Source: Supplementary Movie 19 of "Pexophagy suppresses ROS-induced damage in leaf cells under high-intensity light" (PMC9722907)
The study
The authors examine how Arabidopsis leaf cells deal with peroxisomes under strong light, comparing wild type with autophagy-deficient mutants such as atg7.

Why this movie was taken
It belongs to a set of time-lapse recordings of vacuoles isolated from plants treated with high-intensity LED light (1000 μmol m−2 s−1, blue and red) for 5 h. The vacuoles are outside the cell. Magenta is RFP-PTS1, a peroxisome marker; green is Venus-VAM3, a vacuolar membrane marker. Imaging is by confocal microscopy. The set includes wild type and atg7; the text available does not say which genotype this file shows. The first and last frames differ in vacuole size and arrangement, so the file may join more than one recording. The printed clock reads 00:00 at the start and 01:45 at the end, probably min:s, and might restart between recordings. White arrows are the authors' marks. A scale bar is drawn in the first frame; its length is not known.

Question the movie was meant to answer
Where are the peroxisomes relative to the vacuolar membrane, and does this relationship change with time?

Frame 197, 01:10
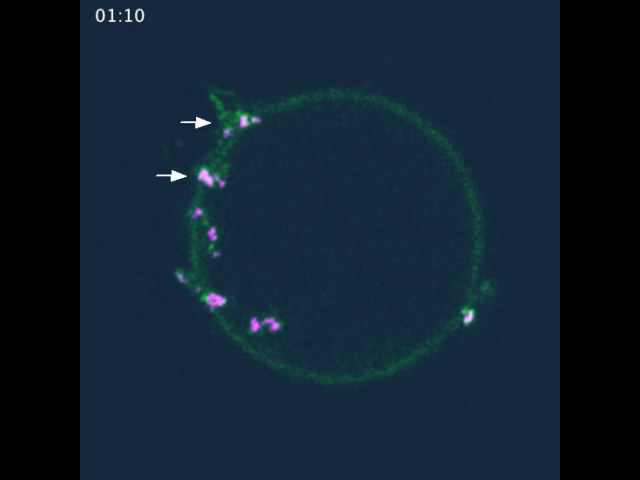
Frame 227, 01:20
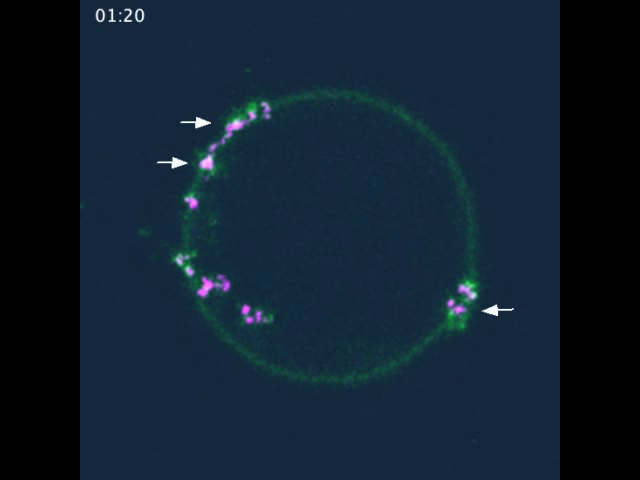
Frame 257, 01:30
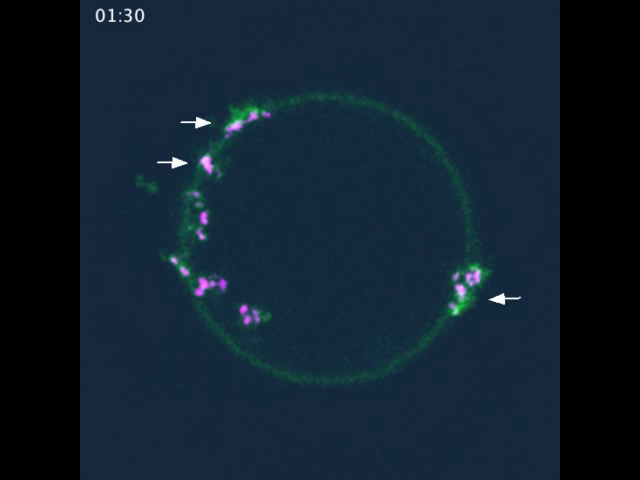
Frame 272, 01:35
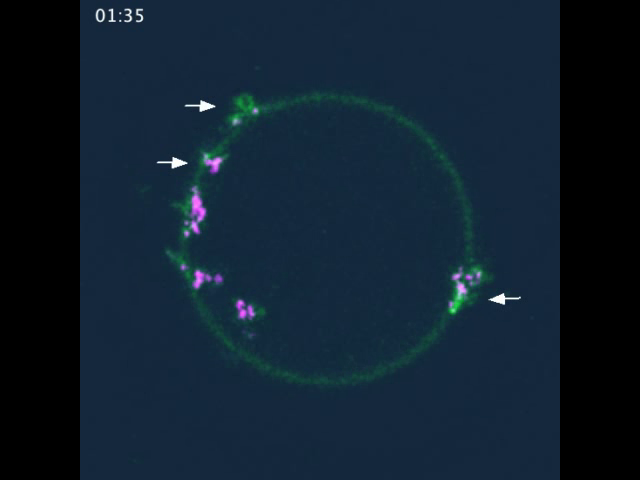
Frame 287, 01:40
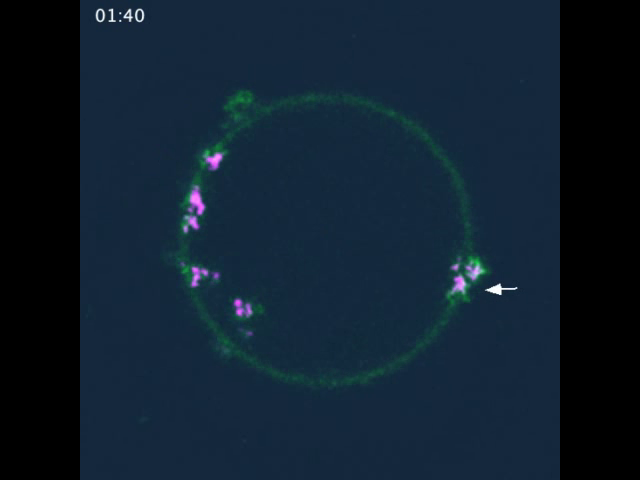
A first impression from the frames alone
A row of peroxisomes crosses the tonoplast outline at one site. Seen: from 01:10 peroxisomes sit on a VAM3 tail outside the rim. By 01:15-01:30 they form an almost continuous row from the outer spike, across the rim, into a cluster with an arm pointing into the lumen. By 01:35 the outer spike is mostly VAM3 with little RFP-PTS1, while the inner cluster and its arm remain. Inference: this is the best place in the movie to look for an open neck of a tonoplast invagination, with peroxisomes lined up along it. It could also be a torn remnant of a cytoplasmic strand with peroxisomes on both faces. The profile is near its widest here, so sidedness is easier to judge than earlier.

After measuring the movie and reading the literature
Peroxisomes on both sides of vacuole edge
At one spot on one isolated vacuole from an autophagy mutant, a few peroxisomes sit on a membrane flap just outside the edge and a larger clump sits mostly just inside it, but they do not form an unbroken row and no open neck between them can be seen.

The deciding tests, a z-stack or an external dye at the site, do not exist for this vacuole, so whether peroxisomes pass through an open neck stays untested. What follows concerns 1 site on 1 atg7(p4) vacuole, seen in 22 images at 5 s. The profile grows from 70 to 146 px as the section moves through the sphere, and is near its widest from 65 s on.

Much of the observation holds. At 70-90 s, peroxisomes sit up to 19 px outside the fitted rim on a VAM3 tail, while a larger cluster and, from 80 s, a side arm reach 30 px inside. By 95-100 s the outer spike is mostly VAM3. The 'almost continuous row' does not hold: along the line joining the spots, RFP falls to 1-5 grey levels near the rim in 6 of 6 time points, and the groups segment as separate objects in 3 of 3 time points at 80-90 s. Against my reading, the gap runs mostly along the rim and both objects touch the rim line, so the gap does not prove a membrane between them. The arm also fades by 105 s.

Is the cluster inside the outline? On a smooth sphere, an object on the surface seen 28 px inside would be about 60 px out of plane; the implied section is 13-31 px thick. Simple projection is unlikely and a dent or pocket is inferred. The sphere model is imperfect, and the faint VAM3 halo may be spill. Different depths on an irregular surface remain possible: outer spots and arm fade together, and Nomarski contrast peaks at different times for the two, though that test is weak.

Among 4 other movies opened, none is a clear independent repeat: Movie 20 appears to be the same vacuole, Movie 18 has an RFP-filled lumen, Movie 22 may show shadows, Movie 17 shows bulbs in an intact cell.

The source paper prints what appears to be this vacuole as Fig. 6c with the site unmarked, and shows lumen-side clusters in Fig. 6f(ii) and Supplementary Fig. 27d. It already argues for capture by invagination that fails to complete in atg7. Similar infoldings are known for starved BY-2 cells and photodamaged chloroplasts.

I conclude: two adjacent groups, one on an outer flap and one in a probable pocket (about 0.5), no neck shown. The site is not unique; the right flank straddles the rim and another cluster lies deeper. Cause and mechanism are untested. Distances stay in pixels because the bar is called 10 um in one place and 5 um in another.

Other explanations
1. Depth or tilt: the groups lie at different depths on an irregular surface and the section passes over them. About 0.25. For: the section drifts through the vacuole (radius 70 to 146 px); outer spots and arm fade together at 95-105 s; Movie 20 local contrast peaks at 80 s in the inner box and 100 s in the outer one, though fixed boxes on a moving object make this weak. Against: radius nearly constant from 80 to 100 s, both groups in one section from 80 to 90 s, and the sphere calculation.
2. True open-neck invagination continuous from flap to pocket. About 0.1. For: both groups touch the rim line, and the cluster extends inward. Against: broken RFP line in 6 of 6 time points, no visible paired VAM3 walls, no visible rim gap. A sub-resolution neck is not excluded.
3. Cluster free or fully enclosed in the lumen. About 0.1. For: the neighbouring cluster at 130-140 deg lies wholly inside (-15 to -43 px) in 6 of 6 measured time points. Against: the cluster at the site touches the rim and stays with it; the authors report little lumenal RFP in atg7.
A torn cytoplasmic-strand remnant could be the origin of the outer flap; it cannot be separated from the favoured account here.

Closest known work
Nearest: PMC9722907 (source, opened): what appears to be the same vacuole and site is printed, and invagination of aggregates is claimed; no neck or row described in the passages read. What is left as new is only the measurement that the two groups at this one site are separate objects. PMC6901504 (opened, passages): tubular tonoplast invaginations capture acid granules in starved BY-2 cells; same geometry, different cargo, intact cells. PMC7226842 (review, opened, passages): tonoplast invagination around photodamaged chloroplasts that atg5 and atg7 fail to complete; different organelle. PMC4411111 (opened, passages): tonoplast bulbs continuous with the main membrane that can hold organelles. PMC10156165 (abstract only): chloroplasts engulfed by the vacuole under strong light.

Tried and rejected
Spliced recordings: rejected, one vacuole throughout. Smooth-sphere projection for the inner arm: disfavoured. Rim-gap test: inconclusive, contaminated by bright spots. VAM3 halo: inconclusive, no spill control. Uniqueness of the site: rejected; the right-flank aggregate also straddles the rim (-8 to +16 px at 80 s) and a cluster at 130-140 deg lies deeper inside. An inward bead chain is also seen at 35-40 s in a lower section. Movie 20 as a depth test: registered at the same clock times but fixed boxes made focus peaks inconclusive. Movie 22 dark chains: undecidable because of possible shadowing.

